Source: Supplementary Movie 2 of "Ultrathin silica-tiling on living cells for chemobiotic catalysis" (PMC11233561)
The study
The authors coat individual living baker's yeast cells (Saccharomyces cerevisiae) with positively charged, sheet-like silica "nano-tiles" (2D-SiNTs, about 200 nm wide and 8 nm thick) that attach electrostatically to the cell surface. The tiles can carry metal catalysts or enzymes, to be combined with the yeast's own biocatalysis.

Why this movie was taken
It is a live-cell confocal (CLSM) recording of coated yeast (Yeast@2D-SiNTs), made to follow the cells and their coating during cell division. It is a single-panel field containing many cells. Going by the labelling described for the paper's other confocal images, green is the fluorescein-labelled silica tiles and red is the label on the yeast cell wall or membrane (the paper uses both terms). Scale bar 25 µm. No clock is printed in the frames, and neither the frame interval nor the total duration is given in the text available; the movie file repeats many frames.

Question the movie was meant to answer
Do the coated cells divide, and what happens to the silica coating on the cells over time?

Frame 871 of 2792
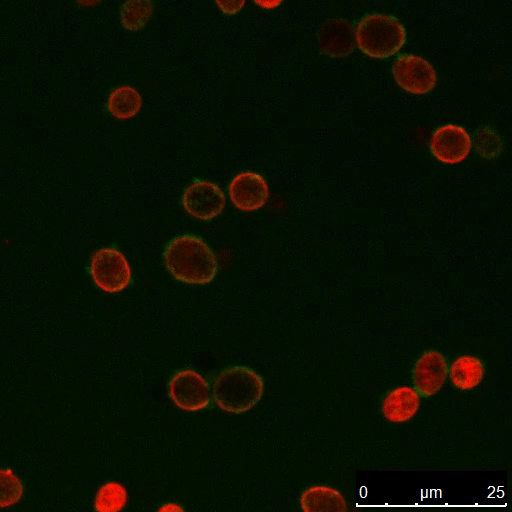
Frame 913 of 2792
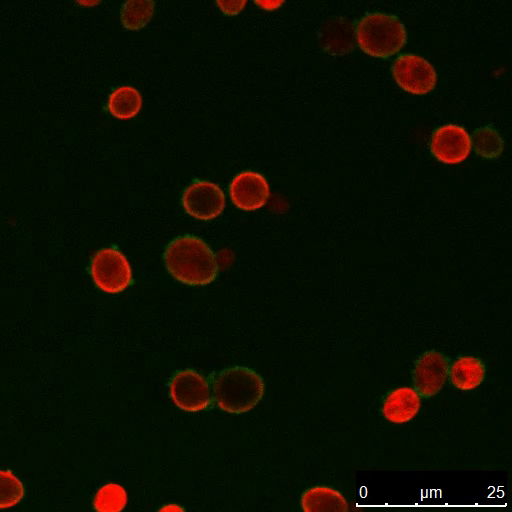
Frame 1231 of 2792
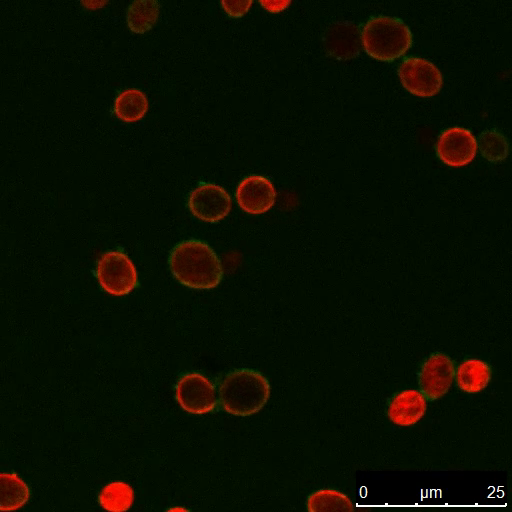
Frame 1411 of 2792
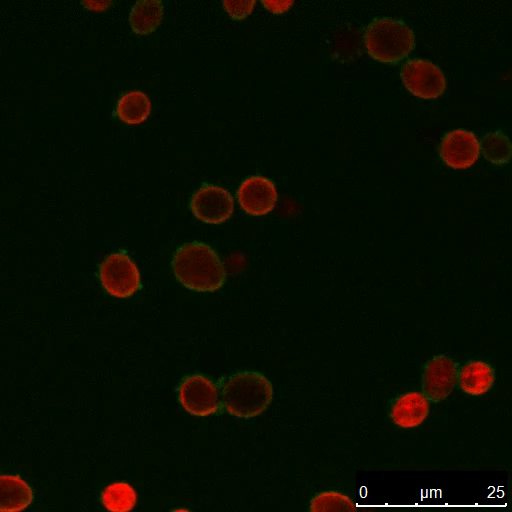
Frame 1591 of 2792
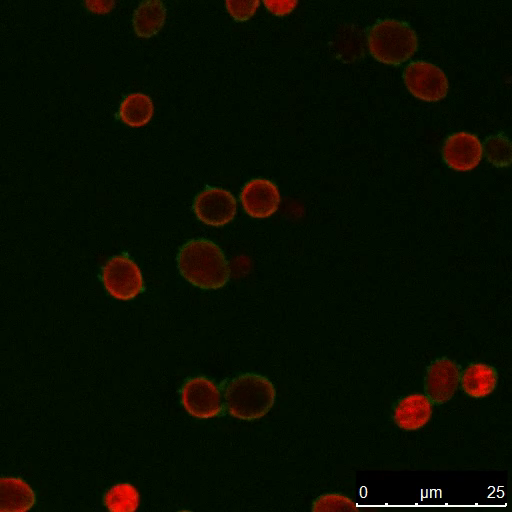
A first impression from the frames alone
Buds on cells in contact appear on the side facing away from the contact. The frames show three touching cells that carry a bud or probable bud, and in each it lies roughly opposite the contact. The neighbouring mother's bud points away from the small ringed mother, the right-hand body lies opposite the coated neighbour, and the new tip on the upper pair's lower cell forms at its free end. Diploid daughters commonly bud first at the pole distal to their birth site, so some of these pairs may be unseparated mother-daughter pairs rather than cells glued by tiles. Alternatively, tile bridges or crowding may bias the choice of bud site. Three cells is too few to exclude chance.

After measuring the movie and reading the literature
Yeast buds do not reliably avoid touching neighbours
Four of six probable buds on touching coated yeast cells in this one movie point away from the neighbour, but two that the first reader missed grow right beside a contact, so the pattern is not a rule and is not clearly more than chance.

Coated yeast cells that touch were said to bud on the side facing away from the contact. The tests that could explain such a pattern (scars, lineage, z-stacks, ploidy, uncoated pairs) cannot be run here. The test that could be run, against random bud direction, does not support the pattern once every probable bud is counted: p=0.07-0.13, or 0.16-0.27 if the sector taken by the neighbour is excluded.

The three listed examples are there, at about 151, 160 and 163-169 degrees from the contact. Two already exist at frame 1. One of these began near 128 degrees and swung outward as it grew, so its alignment is partly later movement. Only the third, on the upper pair's lower cell, starts in the movie; at matched focus its bump rises from about 1 to 5 pixels.

Weakly stained buds show as shadows where they exclude green background dye, and the shadows deepen while blank patches stay steady. Three were not listed. One, in the bottom pair, is opposite its contact at about 177 degrees. Another grows in the notch of that pair, at 43-46 or 67 degrees depending on its mother. The third appears after about frame 1600 beside the contact of the ringed cell and its neighbour, the very pair named in the claim; its area rises from 0 to 105 pixels while the mirror position stays blank. It lies about 29 degrees from the contact if the ringed cell bears it. It is small and its mother is inferred. So four of six probable buds face away and two do not; of the two that clearly began during filming, one does and one does not.

Some measurements favour the claim. The three listed buds alone give p=0.005-0.012, and five buds give 0.024 without a blocked sector. The first set was chosen for fitting, and the second omits the late bud. The buds lie at different depths, so all angles are projections.

Ordinary causes suffice. Diploid daughters rarely bud at their birth pole (3.4%, PMC3577668), neighbours take up room, and six buds are few. Coat in two layers at one contact argues mildly against an unseparated pair there. Nothing supports tiles steering bud sites.

The paper shows part of this field in Fig. 3b without discussing direction, and in Fig. 3c only about one of four hand-read buds is near opposite. The other movie has no contacts. The claim is best treated as an incomplete sample of ordinary budding.

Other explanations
(a) Recent or unseparated mother-daughter pairs with distal first buds (about 35% for at least one pair, compatible with the above). For: angles near 180; known rule. Against: green coat lies in the contacts, in two separate peaks between ringed cell and M1, hinting at separately coated cells there; an out-of-plane neck cannot be excluded. Buds 5 and 6 do not fit first distal buds, though older diploid mothers may bud at either pole.
(b) A weak real lean away from contacts from crowding (about 20%). For: the three listed alone p=0.005-0.012, five buds p=0.024 with no blocked sector; at least 4 of 5 at 150 deg or more p=0.003-0.010, a post hoc cut; five buds with the notch given to the left cell p=0.014-0.059. Against: 0.06-0.10 with a blocked sector; no support once bud 6 is counted; adding Fig. 3c angles to five buds gives p=0.03-0.23.
(c) Tile bridges bias bud site (about 3%). For: coat at contacts. Against: two buds grow beside tile-bearing contacts; no uncoated control.
(d) Shadows are debris or unattached cells (about 10% each for 2, 4 and 5; about 20% for 6, small and late). For: blurred, at different depths. Against: they grow and stay attached through drift. If both 5 and 6 were debris the claim would hold in 4 of 4.
(e) Focus artefact for the tip: rejected by matched sharpness. Bud 6 is darkest after 2200 when sharpness also changed, but it was absent at the sharp frames 871-1100.

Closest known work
Nearest: PMC3577668 (opened at passages): diploid daughters bud at the pole distal to the division site; 3.4% proximal, n=106. Same: bud opposite the former partner. Differs: known ploidy and lineage, no coating. Left as new: only the anecdote that coated touching cells can bud both opposite and beside a contact; no new rule.
PMC5697893 (opened at passages): colony model of axial and bipolar budding with the same daughter rule; no tiles.
PMC8973578 (opened at passages): buds rotate with the mother under flow after emergence; like M1's swing, but flow-driven.
PMC4309424 (opened but the words searched gave no match; its opening, a check, describes unseparated mother-daughter clusters).
PMC4280105 (opening only): electric fields orient bud emergence.
Seven searches found no paper on bud angle against contact in nanoparticle-coated yeast.

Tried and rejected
Correction to my first draft: it counted 4 of 5 and missed bud 6, and it gave eight searches where seven were made. Right-hand cell angles before frame 670 (neighbour cut off). First registration script failed. Equal-area contact gaps not used: blur and splitting make them negative. Movie 1 as control (no contacts). Supplementary Figs 3 and 5 as second samples. Tile density against bud site: impossible in one plane. Treating the shadow in the bottom pair's left cell as no bud and the notch as that cell's gives p=0.045-0.144 for four buds, without bud 6.

